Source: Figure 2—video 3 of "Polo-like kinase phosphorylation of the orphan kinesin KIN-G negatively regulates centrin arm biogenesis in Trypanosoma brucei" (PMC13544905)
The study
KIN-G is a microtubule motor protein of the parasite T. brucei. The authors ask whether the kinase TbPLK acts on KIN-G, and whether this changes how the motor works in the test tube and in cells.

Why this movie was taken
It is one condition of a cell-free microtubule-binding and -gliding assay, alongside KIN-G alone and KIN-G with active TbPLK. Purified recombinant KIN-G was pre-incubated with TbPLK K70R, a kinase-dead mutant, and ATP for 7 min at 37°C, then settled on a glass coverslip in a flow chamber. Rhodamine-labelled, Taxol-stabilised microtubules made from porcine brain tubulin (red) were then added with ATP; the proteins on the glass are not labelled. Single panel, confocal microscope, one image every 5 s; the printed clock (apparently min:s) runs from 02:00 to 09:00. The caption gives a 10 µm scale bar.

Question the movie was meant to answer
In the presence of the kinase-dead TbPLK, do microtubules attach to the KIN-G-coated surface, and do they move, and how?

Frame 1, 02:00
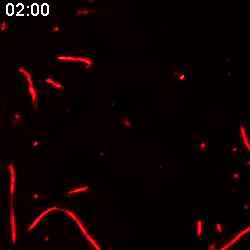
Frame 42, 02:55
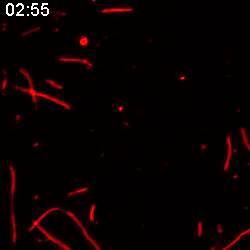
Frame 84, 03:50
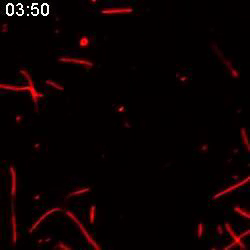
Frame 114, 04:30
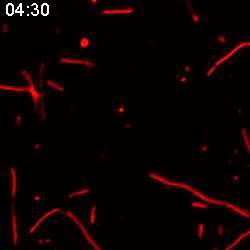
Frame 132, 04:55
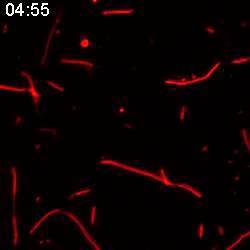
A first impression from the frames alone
Arrival time appears to predict fate: early microtubules are pinned or slow, later ones glide at full pace. Seen: nearly all permanently pinned filaments (arch, upright, short ones at upper left) are present at 02:00. The two best-followed early gliders, the top filament and the one crossing the curved filament, creep at roughly a third of the later pace by eye, then stop for good. Most microtubules entering after about 03:50 glide steadily. Location alone does not explain this, because the long lower filament slides at normal pace through the same upper-left neighbourhood at 06:50-07:50. Inference: the first filaments may occupy and mask non-productive, tightly binding motors, or the motor layer may become more active over minutes through ATP exchange, warming, or loss of an inhibited state or of bound kinase. The notes mention slow early gliders but do not link arrival order to fate.

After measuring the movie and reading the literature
Early stuck filaments probably reflect sampling and roadblocks
In this motor-coated-glass movie the stuck microtubules were nearly all there from the start, probably because stuck ones pile up before filming while movers leave, and the two slow early ones were snagged or breaking, so arrival time itself is not shown to decide a microtubule's fate.

What could not be tested comes first: the two minutes before filming are missing, there is no motor-free glass, and only one field exists for the kinase-dead condition. The sampling explanation is therefore inferred.

The first reader was right about the pattern. With one detector for filaments static for at least 2 min, 9 of 10 in this movie are there from the start, 1 appears at 02:30 and none after 03:50. Two early gliders creep at 0.6-0.8 px/s and stop; late ones run at about 2.2 px/s.

The cause proposed, masked or slowly waking motors, is not supported. Microtubules had been in the chamber with ATP for 2 min before imaging, time for stuck ones to accumulate and gliders to leave. After 03:50, about 10 of 12 detected newcomers come in over an edge (incomplete detector); these must already be gliding. Of four clear landings inside the field, the early one jams and three later ones glide. That leans toward the first reader but is too few. The authors treat never-moving filaments as non-specifically attached and leave them out.

Both named slow filaments are visibly compromised: one lies across a pinned filament from within 5 s of appearing, the other loses its bent leading half. Breakage at pinned tips is well known for kinesin-1. Two other early filaments run at 1.7 and 2.0 px/s.

Other movies are mixed. Early-heavy pinning recurs in 2 of 4 (wild type in Figure 3, T301A) and is absent in 2 (KIN-G in Figure 2, T284A); accumulation predicts this too. Arrival is not decisive: a 02:20 lander glides at once in fig2-video1, a filament arriving about 03:55 jams to 07:00 in wild type, and in T301A a filament pinned from 02:00 sets off at 04:00 and stops again. That last case would fit slow activation as well as chance.

One measurement stands against a purely trivial account. Unobstructed gliders speed up in this field, 1.44 px/s (n=7) to 2.13 (n=14), rho 0.68, p=0.0007 after merging fragments. No significant rise occurs in 4 of 4 other movies; one falls. A long filament holds 2.1-2.2 px/s from 03:50 to 05:40, against activation continuing then. Warming is a known source of such drift but is untested, as is release of the kinase-dead TbPLK. Soaking up of dead motors is established for actin, not shown here.

Verdict: pattern partly confirmed, interpretation not supported, interest low.

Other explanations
A. First filaments mask dead, tightly binding motors (about 8%). For: front-loading in 3 of 5 movies; blocking filaments raise the motile fraction with myosin. Against: pinned filaments cover little of the glass that later ones use (inference from the images); 2 of 5 movies have no early pinned set.
B. Motor layer activates over minutes, by ATP exchange or release of K70R kinase (about 10%). For: rise 1.44 to 2.13 px/s in the only K70R movie; T301A filament released at 04:00 (but no kinase there). Against: ATP present throughout loading; long filament already at 2.2 px/s at 03:50 and steady; no significant rise in 4 other movies; paper reports no effect of K70R on speed.
C. Warming (about 20% as a contributor to the speed rise only). For: known, about 10 min to equilibrate. Against: no rise in sister movies, steady long filament. Untested: temperature not given in the passages read.
D. Non-specific sticking to glass (likely for the immobile filaments; part of the best explanation). The authors so define non-gliding filaments. Untested here.
E. Few and mixed early tracks (n=7 against 14 merged) exaggerating the speed rise. Length does not explain it (rho -0.09).

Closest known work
Nearest: PMC6494787 (passages opened): actin-myosin assays; dead heads are obstacles, and pre-adding non-fluorescent 'blocking actin' raises the motile fraction. Same: the proposed idea that first filaments soak up dead motors. Differs: myosin, deliberate high-concentration blocking.
PMC9719553 (passages opened): kinesin-1 gliding; 111 of 116 breakages occur at pinned tips, probably at a defective motor or dust. Same: a halted filament bends and breaks. Differs: motor, no arrival time.
PMC3108588 (passages opened): gliding speed rises while the slide warms; poor passivation leaves stuck microtubules. Same: speed drift and sticking. Differs: kinesin-1, casein.
PMC11633155 (passages opened): earlier KIN-G assay, about 0.46 um/s; no arrival-time analysis in passages read.
PMC3424228 (passages opened): theory, not about arrival.
Left as new: only an unreplicated speed rise in one K70R field.

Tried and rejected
1. Median step speed per object: rejected; immobile filaments give 0.2-0.4 px/s of noise and crossings swap identities. Replaced by net displacement of free ends over 15 s.
2. Speed statistics on track fragments: looser filter rho 0.46, p=0.003; strict 0.63; merged fragments 0.68, p=0.0007. The rise survives, against my wish to dismiss it.
3. My first statement that nothing repeats elsewhere: corrected; early-heavy pinning repeats in 2 of 4.
4. Static-filament counts in fig3 movies include printed labels (e.g. all or nearly all T284A hits lie at the label, clock or frame edges); removed by eye. In these 61-image movies only arrivals up to about 05:00 could be static for 2 min, so late pins are under-counted.
5. Warming or global activation: weakened by the steady long filament.
6. Landing statistics in fig2-video1 and fig2-video4: not claimed; many hits look like short gliders or were not inspected.
7. No conversion to micrometres: the bar is not drawn on the decoded movie.

